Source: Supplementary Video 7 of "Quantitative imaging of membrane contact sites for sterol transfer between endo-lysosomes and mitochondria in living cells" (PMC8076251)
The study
The authors use live-cell fluorescence imaging and automated image analysis to study the spatial relationship between late endosomes/lysosomes and mitochondria in human skin fibroblasts, in connection with intracellular cholesterol transport and the sterol-binding protein NPC2, which is defective in one form of Niemann-Pick type C disease.

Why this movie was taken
It is one of several zoomed regions cropped from time-lapse recordings made to follow the two organelles over time. The cells are fibroblasts from a patient lacking functional NPC2, given 100 nM Alexa546-labelled NPC2 protein for 72 h (red, marks endo-lysosomes containing NPC2) and stained for 30 min with MitoTracker Green (green, mitochondria). Yellow is where the two signals overlap in the image. Single panel, spinning disk confocal microscope, 60x objective, 37 °C and 5% CO2. One image per second for 3 min (180 frames). No clock or scale bar is printed in the frames, and the scale of this crop is not given.

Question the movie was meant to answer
How do the red and green organelles in this region move and behave relative to each other over the recording?

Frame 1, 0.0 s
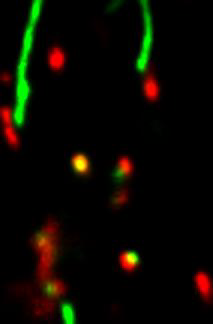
These fibroblasts cannot make functional NPC2, the soluble protein that picks up cholesterol inside late endosomes and lysosomes and, in the usual model, passes it to membrane-bound NPC1 for export. The cells have taken up Alexa546-NPC2 from the medium by endocytosis, so the label marks endo-lysosomes that have received the missing protein and, after 72 h, have probably cleared much of their stored sterol. Mitochondria, marked by MitoTracker Green, are one possible destination for that cholesterol. Both organelles are carried by motors along microtubules and, in other cells, tether at contact sites that can pass lipids or mark mitochondrial fission. The recording asks whether neighbours here stay together, move together or only pass.

At the start, two elongated, tubular mitochondria reach into a sparse region, perhaps the thin cell periphery. Each free tip lies close to NPC2-filled endo-lysosomes, while other endo-lysosomes sit alone. Several compact bodies carry both signals, one almost fully overlapping and others side by side. These could be small mitochondria docked on endo-lysosomes, mitochondrial material being digested inside them, or dye trapped there. The fainter, blurred cluster is probably partly out of focus. A single frame shows proximity; only shared motion would argue for physical attachment.

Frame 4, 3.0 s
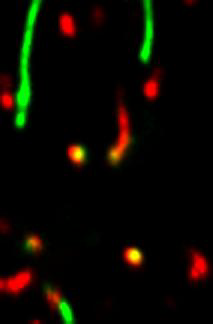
Endo-lysosomes are doing most of the travelling, while the long mitochondria hold almost still. The lone endo-lysosome between them runs parallel to the mitochondria, fast in the first second and then nearly stopped, as expected of a motor-driven run and pause on a microtubule. The blurred cluster separates into discrete organelles within a second, so fast motion during exposure probably contributed to its blur. The stretched endo-lysosome in the centre could likewise be a motion streak, a tubule or several organelles in line.

The two brightest dual-signal bodies keep both labels while barely moving, which favours attachment or a shared compartment over chance passing. Their signals shift around each other, suggesting a pair that turns, unless the two channels were exposed at different moments.

Proximity at tips is less binding: the right mitochondrion's tip withdraws slightly while its endo-lysosome shifts away and back. The left mitochondrion narrows just behind its tip, with an endo-lysosome nearby; one frame cannot establish fission.

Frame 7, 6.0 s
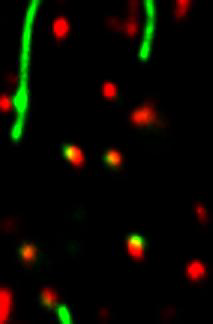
The mobile endo-lysosomes pass or leave their neighbours, while the dual-signal bodies stay paired. The stretched profile in the centre is now clearer: within a second, an NPC2-filled endo-lysosome sits apart from a small dual-signal body that hardly moves. It stretches again a second later and is then compact, so motion blur or brief tubulation, perhaps with fission, remain possible. The endo-lysosome below the right mitochondrion moves steadily away from its tip, so that closeness was not a lasting tether.

The left mitochondrion extends its tip while staying continuous, so the earlier narrowing has not led to fission. Motor pulling probably draws the thin end out beyond the swelling, beside which one endo-lysosome remains, a better candidate for contact.

In the lower bright pair, MitoTracker stays on one side of NPC2, favouring adjacent organelles over uniformly mixed contents. In the upper pair it switches sides within a second, consistent with tumbling or sequential exposure of a jiggling pair.

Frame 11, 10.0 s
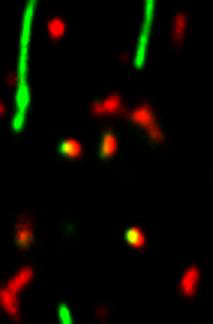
Endo-lysosomes are meeting each other and leaving mitochondria. At lower right, a small NPC2-filled endo-lysosome reaches a larger one within a second, draws apart, touches it again, and by 10.0 s the two share one elongated outline. That sequence fits kiss-and-run or the start of fusion, either of which could spread NPC2 between compartments, but unresolved overlap remains possible. Another endo-lysosome runs up to the one that recently parted from the central dual-signal body.

The endo-lysosome beside the left mitochondrion's swelling moves off within a second or two, yet the swelling persists, so the contact I favoured was transient and not needed to maintain it. That mitochondrion's tip retracts gradually; the right one retracts, then extends abruptly, suggesting alternating forces on free ends.

The three brightest dual-signal bodies stay paired while their labels change sides, and the lower pair's fixed orientation did not last. Each body jiggles between frames about as far as its two labels lie apart, so tethered organelles rotating and one moving body caught in two successive exposures both fit. The body beside the lowest mitochondrion disappears by 9.0 s, leaving that mitochondrion in place.

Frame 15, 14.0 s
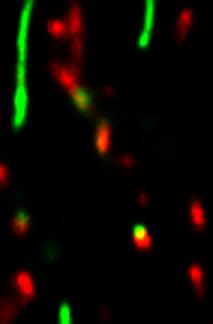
Endo-lysosomes begin to carry small MitoTracker-bearing bodies with them, giving the clearest evidence so far for physical coupling. The upper bright pair stays put until 11.0 s, then travels into the central cluster and on between the long mitochondria over three seconds, keeping both labels. Its MitoTracker part trails NPC2, as if towed by a motor-driven endo-lysosome, although sequential exposure of the channels could create that lag. Two NPC2-only organelles stream past, while the central dual-signal body stretches at 13.0 s but is left behind.

The lower pair appears to split at 11.0 s: MitoTracker sits where the pair was a second earlier, NPC2 lies ahead, and at 12.0 s both are together near NPC2's new position. A single jump between two exposures, MitoTracker first, would look exactly like this. A stretched tether is possible but not required, and even one compartment holding both labels could give the same picture.

At lower right, the shared outline lengthens and resolves into two endo-lysosomes by 13.0 s, so the earlier encounter was not lasting fusion; kiss-and-run or mere overlap remains possible. The right mitochondrion extends, then retracts steadily with no endo-lysosome at its tip, so that movement needs no visible NPC2-labelled partner.

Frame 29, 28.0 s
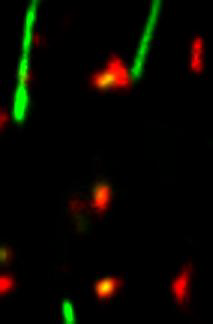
Small MitoTracker-bearing bodies keep travelling with NPC2-filled endo-lysosomes, now over longer runs. The lower bright pair shifts toward the lowest mitochondrion, shows its labels apart at 15.0, 16.0, 18.0 and 25.0 s, regains overlap each time, moves beside that mitochondrion and leaves without joining it. At 15.0 s NPC2 is smeared along the path away from a compact MitoTracker body, and at 25.0 s MitoTracker still sits at the pair's previous position while NPC2 has already reached the next one. Both fit a fast run with MitoTracker exposed before NPC2. The gap at 18.0 s fits this less simply, so some real stretching of a tether remains possible. The central body holds still until 22.0 s, then runs in the same direction; its probable MitoTracker part trails at 23.0 s and by 26.0 s both labels are compact again.

The right mitochondrion bends and retracts alone, but from 23.0 to 28.0 s it extends as a dual-signal endo-lysosome cluster advances beside its tip. That suggests towing or motors on a shared track. In this cluster the MitoTracker body jumps forward at 26.0 s, back at 27.0 s and forward again, so it moves to and fro with the cluster.

Faint endo-lysosomes arrive beside the left mitochondrion's narrow neck by 19.0 s, and one appears to linger there. This is a plausible contact site, but the mitochondrion remains continuous, with no fission.

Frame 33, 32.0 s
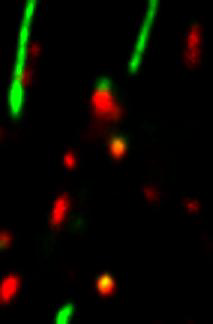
The right mitochondrion briefly joins the dual-signal cluster, then the two part. At 29.0 s its free end bends and extends until its MitoTracker signal merges with the cluster's. By 30.0 s the two MitoTracker signals are apart again while NPC2 still touches the tip, by 31.0 s a clear gap separates them, and at 32.0 s the tip has retracted while the cluster keeps its own MitoTracker-bearing body. Any tether was short-lived. Fusion followed by fission, or a touch below the resolution limit, could both look like this, and that body was already there at 28.0 s.

The central dual-signal body travels back toward the long mitochondria, so its transport is probably bidirectional. At 31.0 s NPC2 has dashed ahead, leaving faint MitoTracker signal near the previous position. One second later NPC2 has stalled and the labels overlap. A tethered partner catching up fits, but so does MitoTracker being exposed first.

The endo-lysosome at the left mitochondrion's neck stays throughout, strengthening the case for contact, still without fission. The lower pair turns in place.

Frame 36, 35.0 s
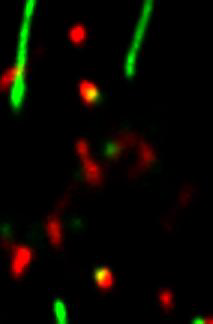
The dual-signal pairs now behave in two ways: two hold together in place, and the labels of one come apart. In the upper cluster, NPC2-only endo-lysosomes stream away toward the centre, while the remaining pair stays together. Its MitoTracker-bearing part changes side from second to second, by about as much as the pair itself moves between frames, so either a pivoting tethered organelle or a jiggling pair caught in successive exposures fits. The lower pair's orientation changes more slowly.

The central body holds still until 34.0 s. By 35.0 s its MitoTracker signal remains in place, while NPC2 spreads into a faint arc reaching another endo-lysosome. The NPC2 partner has probably run off along a curved track, or drawn into a tubule. If MitoTracker was exposed first, the whole body may have left together, so this frame does not show that the link broke.

At the left mitochondrion's neck, a brighter endo-lysosome arrives at 34.0 s, and one lies across to the far side by 35.0 s. It may have crossed over or been replaced, so I can no longer assume one lasting contact. The mitochondrion stays continuous. The right one extends, then partly retracts, without regaining the cluster.

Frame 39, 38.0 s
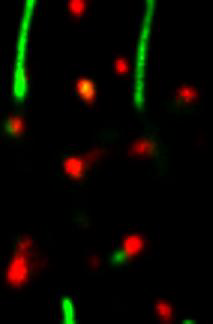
The endo-lysosomes at the left mitochondrion's neck leave by 38.0 s without dividing it, so that contact was temporary and shows no sign of driving fission here. A dual-signal body meanwhile travels from the lower left to just below this mitochondrion's tip and slows. Its MitoTracker part trails during the fast run and draws alongside NPC2 at the end, as expected of a towed partner or of sequential exposure.

The right mitochondrion extends steadily with no endo-lysosome at its tip, again suggesting its own motor attachment or microtubule growth.

The upper pair's labels keep changing side. The lower pair also changes fast now and moves off upward; by 38.0 s its two parts are resolved but still touching, with MitoTracker behind. At 36.0 s a faint MitoTracker patch appears farther along the arc NPC2 took from the central position, then fades as NPC2 organelles move through, so that body may have travelled off rather than split. At lower left, a small endo-lysosome joins a larger one in a shared outline, possibly fusion, possibly overlap.

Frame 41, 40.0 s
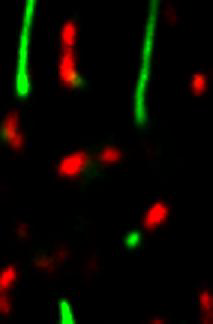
The lower pair makes a fast run, with its NPC2-filled endo-lysosome seen far ahead of its MitoTracker-bearing partner. The two overlap closely at 39.0 s. By 40.0 s both have moved up toward the right mitochondrion, NPC2 about five times as far, leaving a dark gap. The shared direction fits motor-driven transport. A stretched tether, a broken link, or MitoTracker being exposed just before NPC2 during the run could each open this gap, so it does not by itself show that the labels mark separate bodies or that one pulls the other.

The upper pair ends its jiggling in place and shifts toward the left mitochondrion, MitoTracker trailing. An NPC2-only organelle descends to meet it end to end; a faint NPC2 streak at 39.0 s suggests that the lone endo-lysosome near the right mitochondrion also arrived. Their joined outline could be docking, fusion or overlap.

The lower-left endo-lysosomes stretch into one long profile, then appear as two by 40.0 s, so lasting fusion looks unlikely. The right mitochondrion keeps extending and bends, still without an NPC2-labelled partner at its tip.

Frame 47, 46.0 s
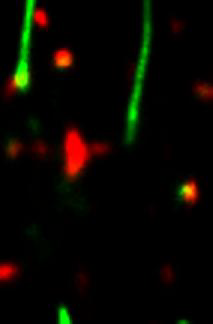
The lower pair stays together through repeated fast moves. After the gap at 40.0 s both labels overlap by 41.0 s, between their two earlier positions. They part again at 42.0 s with MitoTracker on the opposite side as the pair reverses direction, then stay close as it makes a fast run to a place beside and below the right mitochondrion's tip between 44.0 and 45.0 s. In each case MitoTracker lies nearer the earlier position and NPC2 nearer the later one, so MitoTracker being exposed first explains the gaps without a long, elastic link. A flexible tether remains possible, and the shared travel still argues for coupling or a common compartment.

The upper pair's end-to-end partner leaves by 43.0 s, so that joining was transient, while the pair itself becomes compact. From 43.0 s, NPC2 signal overlaps the left mitochondrion's swollen tip, with a faint NPC2 streak toward the pair until 45.0 s. An endo-lysosome has probably reached the tip, perhaps with a tubule; the slight tip retraction began earlier, so this contact did not start it.

The central endo-lysosomes resolve into two, then form one bright outline at 46.0 s, either fusion or crowding. The right mitochondrion's end hooks, then straightens and extends, suggesting shifting forces along it.

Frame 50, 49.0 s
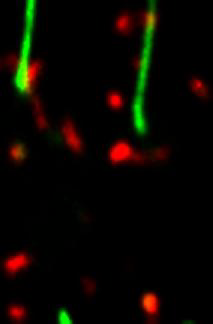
Traffic between the long mitochondria breaks up a cluster, while dual-signal bodies make fast runs. The central outline becomes V-shaped at 47.0 s, then stretches into two NPC2-filled endo-lysosomes joined by a thin curved bridge, which part by 49.0 s. Lasting fusion is therefore unlikely; a pulled membrane tubule that thinned or broke fits, as does smear from fast motion. One product stops just short of the right mitochondrion's tip, which had already retracted slightly.

The upper pair leaves its place: at 47.0 s a faint body with MitoTracker remains while an NPC2 streak points away, and by 48.0 s that body is gone. The labels may have separated, but a run begun between the two exposures would look the same, so separation is not shown. The lower pair runs toward the lowest mitochondria, MitoTracker lying part-way along the path across a gap at 48.0 s, then overlaps NPC2 again, as a tether or sequential exposure would produce.

At the left mitochondrion's tip, NPC2 signal shifts from one side to the other. An endo-lysosome may have rounded the tip, or another replaced it; the mitochondrion stays continuous.

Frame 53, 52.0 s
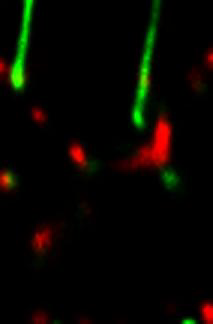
The lower pair makes its longest run yet, its endo-lysosome and MitoTracker-bearing partner both ending near the right mitochondrion. It barely moves until 50.0 s, then NPC2 dashes upward within a second with a faint, smeared MitoTracker signal behind it on the same line. By 52.0 s it has probably reached the endo-lysosome already near the tip: they share an angled outline, with a dim MitoTracker body at its lower end. That fits docking or crowding on crossing tracks; fusion is unproven, and the mitochondrial tip only wavers. MitoTracker's place between the pair's earlier and later positions fits its earlier exposure as well as towing.

A faint MitoTracker body also stays beside the central endo-lysosome and, at 52.0 s, lies ahead as NPC2 moves downward, which exposure lag explains less easily. This may be the upper pair's partner, arriving with its endo-lysosome. The far-left pair likewise stretches as it descends, then closes up.

NPC2 leaves the left mitochondrion's tip by 51.0 s, without fission. Another endo-lysosome skirts the right mitochondrion's shaft, and NPC2 overlaps it at 52.0 s.

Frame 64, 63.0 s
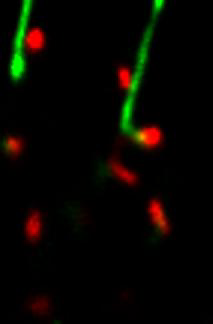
The right mitochondrion meets a MitoTracker-bearing body delivered by an endo-lysosome. This dual-signal pair descends from the right by 54.0 s, MitoTracker trailing NPC2, reaches the tip's side by 56.0 s, then slows while the mitochondrion retracts until 58.0 s. The mitochondrion then re-extends. At 61.0 s the body sits between tip and endo-lysosome, and by 63.0 s the free end bends sharply and its signal continues into it. As at 29.0 s, this could be fusion with a small mitochondrion or unresolved touching; whether they stay joined will help decide.

Endo-lysosomes still meet briefly: the descending one joins another by a thin NPC2 bridge at 56.0 s and is separate by 58.0 s, as a tubule or overlap would allow.

NPC2 remains along the right mitochondrion's shaft, changing sides, so this may be a sliding contact, unless carriers replace one another. The left mitochondrion's tip broadens, then narrows, while an endo-lysosome lingers along its shaft from 58.0 s, with no fission.

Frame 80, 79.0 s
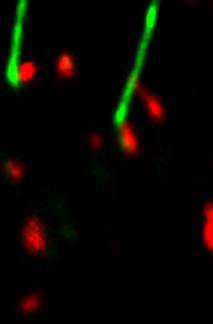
The right mitochondrion's free end stays engaged with NPC2-filled endo-lysosomes for much of this interval, and they probably help steer it. By 66.0 s the earlier endo-lysosome has apparently parted, while the mitochondrial hook remains. Its MitoTracker-bearing partner may have fused with the tip, but a hook made by the tip alone would look similar. Another endo-lysosome meets the tip, and by 68.0 s the end has swung and extended toward it. NPC2 overlaps the tip at 71.0 s, lies along a new bend at 74.0 s, then shifts beside it as the mitochondrion retracts by 79.0 s. A MitoTracker fringe on the endo-lysosome just beyond the tip could be a released fragment or another carried body.

The endo-lysosome beside the left mitochondrion slides down the shaft to the swollen tip, so lasting closeness does not require a fixed tether. The right shaft's NPC2 contact ends by 66.0 s; at 79.0 s a different endo-lysosome points a thin tail, tubule or motion smear, at that shaft.

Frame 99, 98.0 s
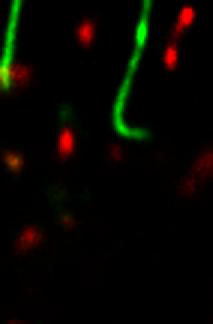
The right mitochondrion's free end is drawn sideways into a long hook, with an endo-lysosome probably pulling it at first. The mitochondrion extends straight past an NPC2-filled endo-lysosome by 82.0 s, retracts slightly and extends again. By 88.0 s its end has turned sharply toward that endo-lysosome, with NPC2 overlapping the tip. NPC2 then stays at or beside the end in every frame to 95.0 s, capping the thinned, lengthened arm in the last of these. At 96.0 s it leaves as a long streak and the arm does not follow, yet the hook persists and by 98.0 s reaches farther. The mitochondrion's own motors, microtubule attachment or slow relaxation could hold it, so the endo-lysosome may start the bend without being needed to maintain it.

NPC2 also crosses this mitochondrion's shaft swelling at 92.0 s and is gone by 95.0 s, without fission.

At the left mitochondrion's tip, NPC2 stays adjacent or overlapping, the most persistent contact so far if it is one endo-lysosome. Both long mitochondria shift the same way, so joint displacement there does not prove tethering. The far-left pair keeps both labels.

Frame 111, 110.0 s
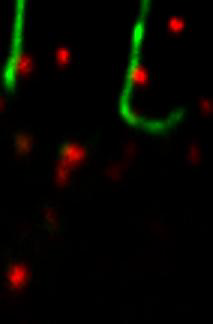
The right mitochondrion lengthens its sideways arm with no NPC2-filled endo-lysosome at its tip in any frame, and by 110.0 s the end curls back upward. Continued towing by a labelled endo-lysosome is therefore unlikely. The mitochondrion's own motors on a crossing microtubule, or pulling by an unlabelled partner, would explain sustained growth around a nearly fixed elbow.

Endo-lysosomes instead visit its bend and shaft. NPC2 crosses the base of the arm at 101.0 s, a faint endo-lysosome sits at the elbow around 103.0 to 105.0 s, NPC2 overlaps the shaft in two places at 106.0 s, and a bright one closes in from the side to lie against the shaft at 110.0 s. The mitochondrion stays continuous, so these look like passing encounters or crossing tracks.

The left mitochondrion keeps NPC2 beside its end, although the contact shifts slightly up the shaft. The central pair moves in among these organelles and keeps both labels. Its MitoTracker lies behind NPC2 during the run and then changes sides once the pair slows, as a tethered partner or a jiggling pair caught in successive exposures would show. By 110.0 s another NPC2 profile joins from below, as docking or overlap.

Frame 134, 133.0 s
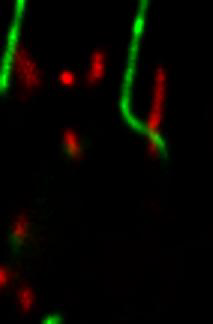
The right mitochondrion pulls in its sideways arm and then regrows it. The arm reaches farthest at about 116 s. Just before, an NPC2-filled endo-lysosome enters the hook, touches the arm at 115 to 116 s, then hovers inside the hook, off the mitochondrion, until 121 s as the arm shortens. The contact coincides with the reversal, but nothing here shows that it caused it. By 123 s only a thick, bright stub remains as its contents crowd together. The arm re-extends from nearly the same elbow between 126 and 131 s with no NPC2 at its tip. A persistent crossing microtubule with opposing motors fits. A long NPC2 profile descends from 131 s and crosses the thinned end at 133.0 s; the end had already turned down before it arrived, so the profile did not start that bend. It is about twice as long as the distance it covers in a second, which favours a tubule over motion smear. The shaft contact is gone by 118.0 s, without fission.

The left mitochondrion drifts to the edge of the recorded region and NPC2 follows only partly, then spreads and dims by 133.0 s, so this long contact looks loose. The central pair sheds its NPC2-only neighbour by 118.0 s but keeps its MitoTracker-bearing partner. The far-left pair, if correctly followed, descends with MitoTracker trailing and moves slightly back by 133.0 s with MitoTracker now below, as towing or exposure lag predicts.

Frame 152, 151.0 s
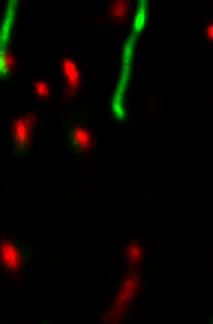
A long NPC2-filled tubule stalls across the right mitochondrion's end, then slides off without carrying it along. The profile lies over the tip region from 133.0 s, hardly advances and even shifts slightly back until 138.0 s, then moves on, trailing just beyond the tip by about 142.0 s before it dims and bends. Its length persists throughout, so a motion smear is unlikely. At 146.0 s a bright endo-lysosome touches its rear end and is gone a second later. By 151.0 s it has a rounded body behind a longer piece, perhaps from tubule fission, or a separate organelle following.

The mitochondrion's arm shortens from about 134 s, while the tubule still lies over its end, and continues after the tubule clears, becoming a bright stub by 145 s. The contact therefore did not hold the tip out. This is a transient meeting, and retraction without a visible partner has occurred before, so the two may be unrelated.

The left mitochondrion's tip keeps NPC2 beside or over it in most frames, so the contact outlasted its dimming. Between the mitochondria, two NPC2-only endo-lysosomes merge outlines at 139.0 s; one then probably visits the central pair and leaves, as two such bodies and the dual-signal pair are distinct at 151.0 s, arguing against lasting fusion.

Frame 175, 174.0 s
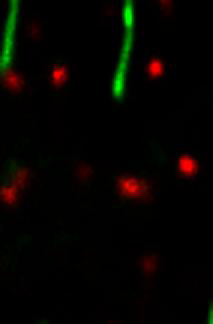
The right mitochondrion buckles and recovers without breaking. Its shaft folds below the swelling from 152 s, most sharply near 155.0 s, with only faint, passing NPC2 signal nearby, so opposing motors or a shifting microtubule probably compressed it. At 157 s a bright endo-lysosome lies on the lower shaft; by 158 s it is just below the swelling and the fold has straightened, and at 159.0 to 160.0 s the shaft bows slightly the other way with NPC2 on the swelling. It may help pull the shaft straight or simply share its track. NPC2 overlaps the shaft farther down again at 162.0 s and stretches along it at 166.0 s, but is off it by 170.0 s. This fits a sliding, temporary contact, without fission, and the tip ends slightly retracted.

The central pair probably advances to that tip by 159.0 s, MitoTracker trailing, but does not visibly join it. Its partner is hard to see from 162.0 s, so the pairing may have ended, left focus or faded, since MitoTracker in the left mitochondrion has fallen to about half its starting brightness. Two NPC2 endo-lysosomes share one bright outline at 166.0 s and are apart by 168.0 s, again arguing against lasting fusion.

NPC2 stays near the left mitochondrion's end, sometimes across a small gap, then touches it at 174.0 s: a loose association rather than a rigid tether, although this end now lies at the edge of the recorded region.

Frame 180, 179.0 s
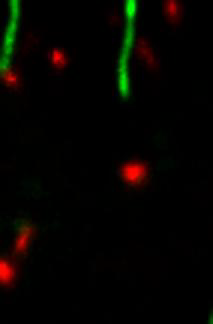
The far-left endo-lysosome again carries its MitoTracker-bearing partner. The pair holds nearly still until 176.0 s, then NPC2 runs downward with MitoTracker stretched behind it until 178.0 s. At 179.0 s NPC2 stalls and MitoTracker closes up on its upper end, as a flexible tether would allow, though exposure lag could contribute. Another NPC2 endo-lysosome has arrived just below.

A faint endo-lysosome reaches the bright central one at 176.0 s. No separate profile remains by 178.0 s, so fusion is possible, but it may simply overlap or have left focus, and the recording ends too soon to tell.

The right mitochondrion straightens with nothing labelled at its tip. At 179.0 s the neighbouring endo-lysosome dims into a streak toward its shaft, a fast run or a tubule. NPC2 stays at the left mitochondrion's tip.

Overall, most contacts with the long mitochondria were temporary and none visibly divided one, whereas small MitoTracker-bearing bodies repeatedly travelled with endo-lysosomes. Cholesterol transfer itself was not measured.

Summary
NPC2-filled endo-lysosomes were the mobile partners here, making fast, stop-and-go runs, probably driven by motors on microtubules. The two long mitochondria stayed continuous while their free ends extended, retracted and bent. Early on, compact bodies carrying both labels jiggled in place (0–10 s). From 11 s, endo-lysosomes travelled with small MitoTracker-bearing partners; the lower pair showed gaps and regained overlap repeatedly between 11 and 49 s. In most of these gaps MitoTracker lay nearer the pair's earlier position and NPC2 nearer its later one, as expected if MitoTracker was exposed first. Endo-lysosomes also met one another, stretched into bridges and usually parted (46–49 s). The right mitochondrion met dual-signal bodies at 29 and 61–63 s, the second time possibly joining a small mitochondrion. An endo-lysosome stayed at its end as it turned sideways (88–95 s) and then left; the arm grew on until about 116 s, was pulled in by 123 s, regrew by 131 s, shortened again under a stalled NPC2 tubule (133–142 s), and the shaft buckled (152–156 s) and straightened. NPC2 stayed near the left mitochondrion's end in most frames from about 79 s. No contact visibly divided a long mitochondrion, and every NPC2 overlap with the right one that could be followed was reversed. Cholesterol transfer was not measured.

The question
The movie answers this partly. It shows two kinds of relationship. Endo-lysosomes mostly pass, touch or slide along the long mitochondria and leave (neck contacts at 19–38 s, tip contacts at 67–71, 88–95 and 133–142 s, shaft contacts at 106–117 s and 157–169 s), with a longer, loose association at the left end. Small MitoTracker-bearing bodies instead travel with endo-lysosomes over several runs (11–14, 44–45, 50–52 and 176–179 s), which is the best evidence for coupling. The movie does not show whether tethers exist, whether the small bodies are intact mitochondria, or whether the two labels sit in one compartment. Across the recording, NPC2 matches the MitoTracker bodies' positions one frame later as well as in the same frame, and far better than one frame earlier; an exposure lag of about half a second would do this, and so would towing. Gaps, trailing and side changes are therefore weak evidence for stretching or pivoting tethers. Diffraction-limited overlap, loss of focus, MitoTracker fading, cropping of the left end and uncertain identity also limit the reading.

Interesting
1. The small bodies could be mitochondrial fragments tethered to endo-lysosomes, mitochondrial material inside them, or trapped dye. I am fairly confident of shared transport, but unsure of identity. Simultaneous two-channel imaging with a matrix protein, an outer-membrane marker and an autophagy marker, followed by correlative electron microscopy, would separate these.

2. The right mitochondrion's arm extended, retracted and regrew around nearly the same elbow (98–131 s), mostly with no NPC2-labelled organelle at its tip, although one touched the arm at 115–116 s as it reversed. A crossing microtubule with opposing motors could explain this. I am confident of the shape changes, but moderately confident at best of the mechanism. Labelled microtubules and ER, with acute kinesin or dynein inhibition, would test it.

3. Endo-lysosomes formed thin bridges after brief encounters (46–49 s), and one long profile kept its length for about 20 s (131–151 s). The long profile is probably a tubule; the brief bridges may be tubules, kiss-and-run contacts that share NPC2, or motion smear. In other cells, lysosomes often tether and untether without fusing (PMC9437119). I am least confident of content exchange. Faster imaging with a membrane marker and photoactivatable NPC2 would test both.

